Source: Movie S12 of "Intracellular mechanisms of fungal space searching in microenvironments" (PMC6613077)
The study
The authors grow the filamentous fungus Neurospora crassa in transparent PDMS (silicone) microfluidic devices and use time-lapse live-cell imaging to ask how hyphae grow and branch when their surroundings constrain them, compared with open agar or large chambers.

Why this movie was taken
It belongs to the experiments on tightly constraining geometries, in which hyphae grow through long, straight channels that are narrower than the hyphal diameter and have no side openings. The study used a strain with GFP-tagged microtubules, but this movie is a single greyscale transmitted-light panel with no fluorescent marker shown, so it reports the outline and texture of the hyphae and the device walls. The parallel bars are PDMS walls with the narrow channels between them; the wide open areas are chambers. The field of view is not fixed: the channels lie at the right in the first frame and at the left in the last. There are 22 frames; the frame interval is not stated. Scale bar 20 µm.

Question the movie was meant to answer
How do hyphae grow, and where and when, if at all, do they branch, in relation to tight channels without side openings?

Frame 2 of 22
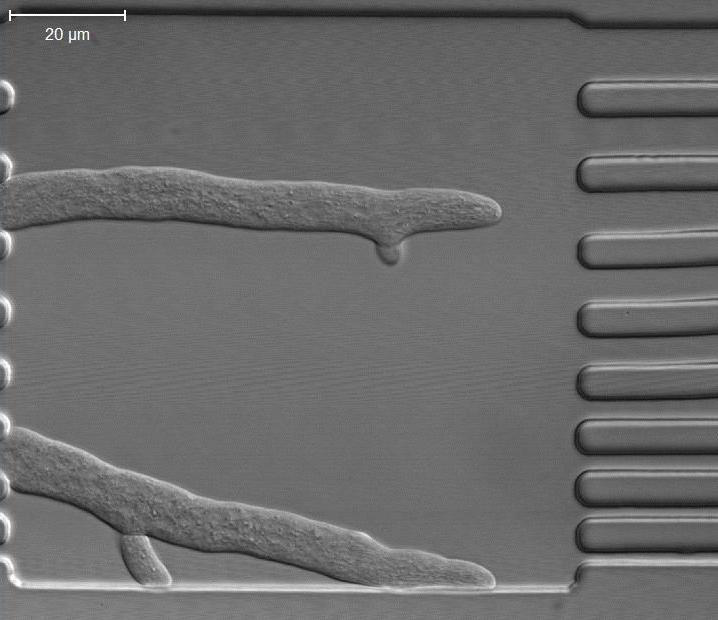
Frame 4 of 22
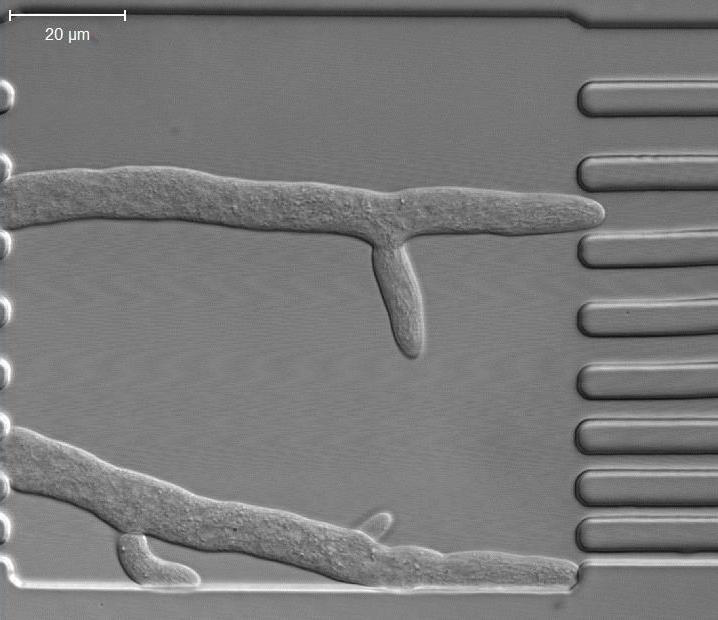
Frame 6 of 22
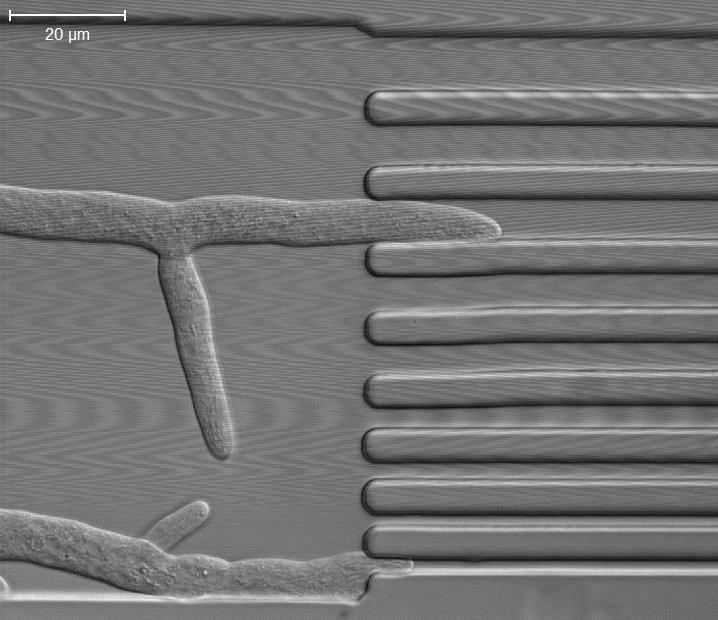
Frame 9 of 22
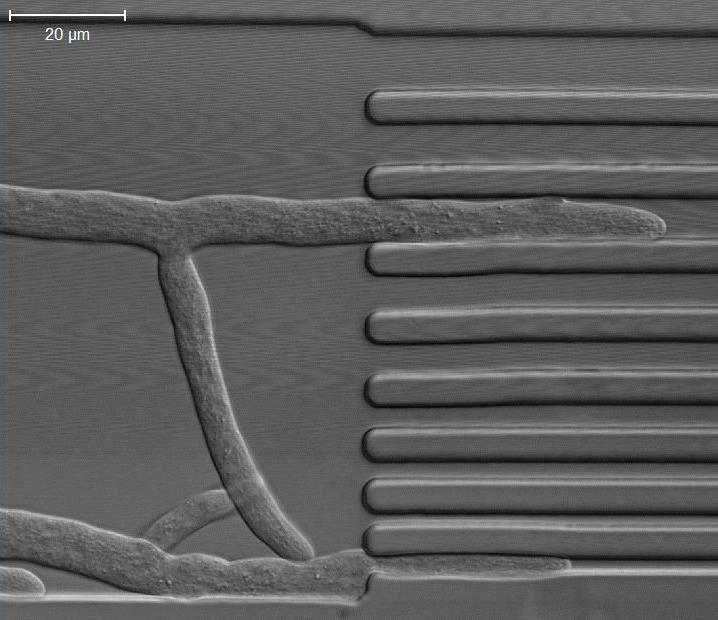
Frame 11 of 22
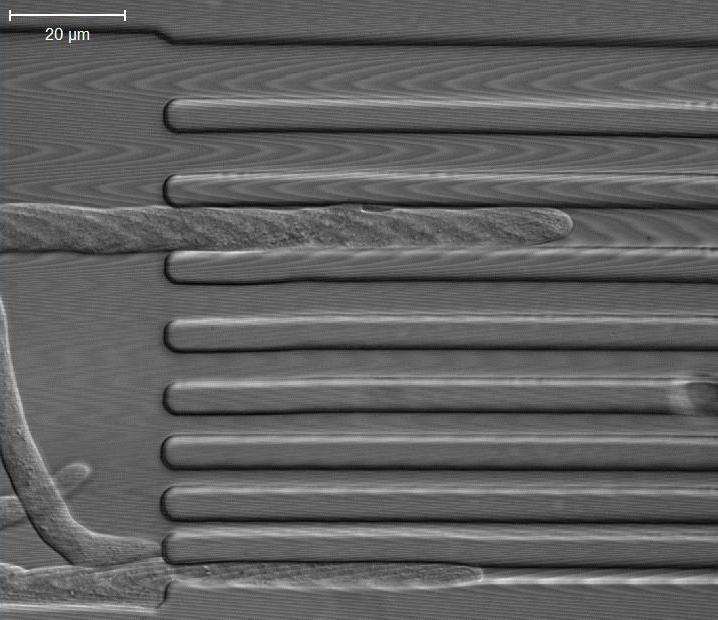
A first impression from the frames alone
Both branching episodes are nearly synchronous in two separate hyphae. Seen: the upper hypha buds in frame 2, and the lower hypha's slender branch begins as a shoulder in frame 2 and a nub in frame 3. Both are then silent until frame 19, when the upper exit bud, the lower exit nub and the rounded outline in the loosened pillar become clear together, although the upper apex is about twice as far beyond its exit as the lower. The branch-to-branch distance across the channel is about 135-140 µm in both. Inference: release from confinement is not the only reading. A branching rhythm, a pressure or nutrient signal shared through a common parent network, or an outside disturbance such as a stage move could set the timing, with geometry setting the place. The lower hypha's two pre-channel branches are only about 40 µm apart, which argues against a fixed spacing. A faint shadow at the upper exit in frame 18 may be an earlier start. With two hyphae this may be coincidence.

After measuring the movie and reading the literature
Two hyphae branch together, probably by coincidence
Two neighbouring fungal threads put out side branches within about one movie frame of each other on two occasions, but their parallel positions and an ordinary delay behind the tip are enough to explain it, and two threads are too few to show a shared signal.

What could not be tested comes first. The claim needs many neighbouring hyphae, channels of different length and a log of stage moves; this movie has two hyphae and two episodes, and 0 of 5 other movies opened contains a comparable pair.

What is seen: in 2 of 2 episodes, branches on the two hyphae become visible within one frame of each other. The upper hypha swells in frame 1 and buds in frame 2; the lower shows a shoulder in frame 2 and a nub in 3. At the exits the upper has a shadow in 18 and a bud in 19; the lower has a nub in 19, when a rounded outline also appears in the neighbouring pillar. At roughly two minutes per frame, inferred from the paper's transit time, the agreement is coarse.

The quiet interval is less certain than reported. In 1 of 2 hyphae, the upper, a bulge appears inside the channel at frame 9, and a wedge lengthens forward from it at about 1.7 µm per frame. A squeezed branch is slightly favoured, because the wedge grows steadily and appears to indent the parent. But the wall also moves outward ahead of the wedge, by as much as over it, so wall movement does not separate a branch from a fluid pocket. I therefore do not use it to overturn the paper's statement that such channels preclude lateral branching.

A shared clock is not needed. Both apices are level in frame 1, and candidate sites start 1.5 to 4.4 frames after the tip passes. Independent delays of that size would bring both episodes within one frame about 18% of the time. This null reuses the tested events. Equal spacing is largely imposed by the common 97 µm channel. Stage moves do not match consistently, although the 17-18 move coincides with the first exit shadow.

Against this reading, the lower hypha left its channel 2.3 frames later, yet both exit buds are first clear in the same frame; the null gives about 10% for that, and a third outline starts then too. That is suggestive but well within chance for two hyphae, and the cause stays open.

The paper already reports branching on exit, citing this movie, and Fig. S26 shows it. Fukuda and colleagues report multiple branches after exit from narrower channels; synchrony among hyphae in channels is known for the circadian clock. In the passages read, none compares branch onset between neighbours over minutes. What remains is a two-hypha coincidence of low priority.

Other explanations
1) Fixed delay after leaving confinement as the sole timer (~8%). For: 2 of 2 exit branches start within ~3 µm of the exit; the paper reports exit branching in n = 14. Against: delays of 3.8 vs 2.1 frames, and a third outline starts in frame 19 inside the channel zone.
2) Shared pressure, nutrient or network signal (~7%). For: three sites become clear in frame 19, two of them in one hypha; the 2.3-frame exit gap shrinks to under about one. Against: no joint change in tip speed at frames 2 or 18-19; the frame-9 event, if a branch, is unpartnered. The common parent is out of view.
3) Autonomous rhythm of ~17 frames (~3%). Against: two lower pre-channel branches only ~40 µm apart (first reader; both visible). Two episodes cannot define a period.
4) Stage move or other disturbance (~2%). Against: 6 moves, 5 without a clear new bud soon after; none precedes the first episode in the movie. For: the 17-18 move coincides with the frame-18 shadow, so it is not excluded.

Separate question, the in-channel wedge: squeezed branch ~60%, fluid pocket ~40%. For a branch: it lengthens steadily from a fixed base and the parent outline below it looks indented. For a pocket: smooth texture, no visible cytoplasm, and wall movement that is not confined to the wedge: a wall lifted by a widening hypha could leave a growing gap.

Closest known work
Nearest opened: PMC6613077 (source), same movie, reports branching on exit. Left as new: only the side-by-side onset comparison in 2 hyphae, which does not establish synchrony.
PMC8092280 (opened, "branch" passages): N. crassa leaving 1 µm channels swells and regrows as multiple branches; same place, but depolarised tips and no synchrony claim seen.
PMC7481688 (opened, "branch" passages): N. crassa and T. helicus in microchannels, with branching points marked in hyphae in 10 µm channels; no neighbour onset comparison seen.
PMC11189396 (opened, "branch" passages): circadian clocks synchronised among hyphae by a reporter, not branch onset over minutes.
PMC10522335 (abstract only): coordinated oscillation of fusing hyphae.
PMC7035296 (abstract only): branching dynamics of a Podospora network.

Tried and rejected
Stage-move trigger: no consistent match, one partial coincidence at 17-18. Spliced or uneven frames: no sign. Fixed spacing: largely imposed by channel length and level apices. Synchrony against independent delays: not distinguished (P = 0.18 both episodes; 0.10 for same-frame exit onset). Wall deflection as proof that the wedge is a branch: came out against, since the wall also moves ahead of the wedge (x = 900). The control pillar edge named in the a check printout was not computed. Replication in other movies: no suitable pair.

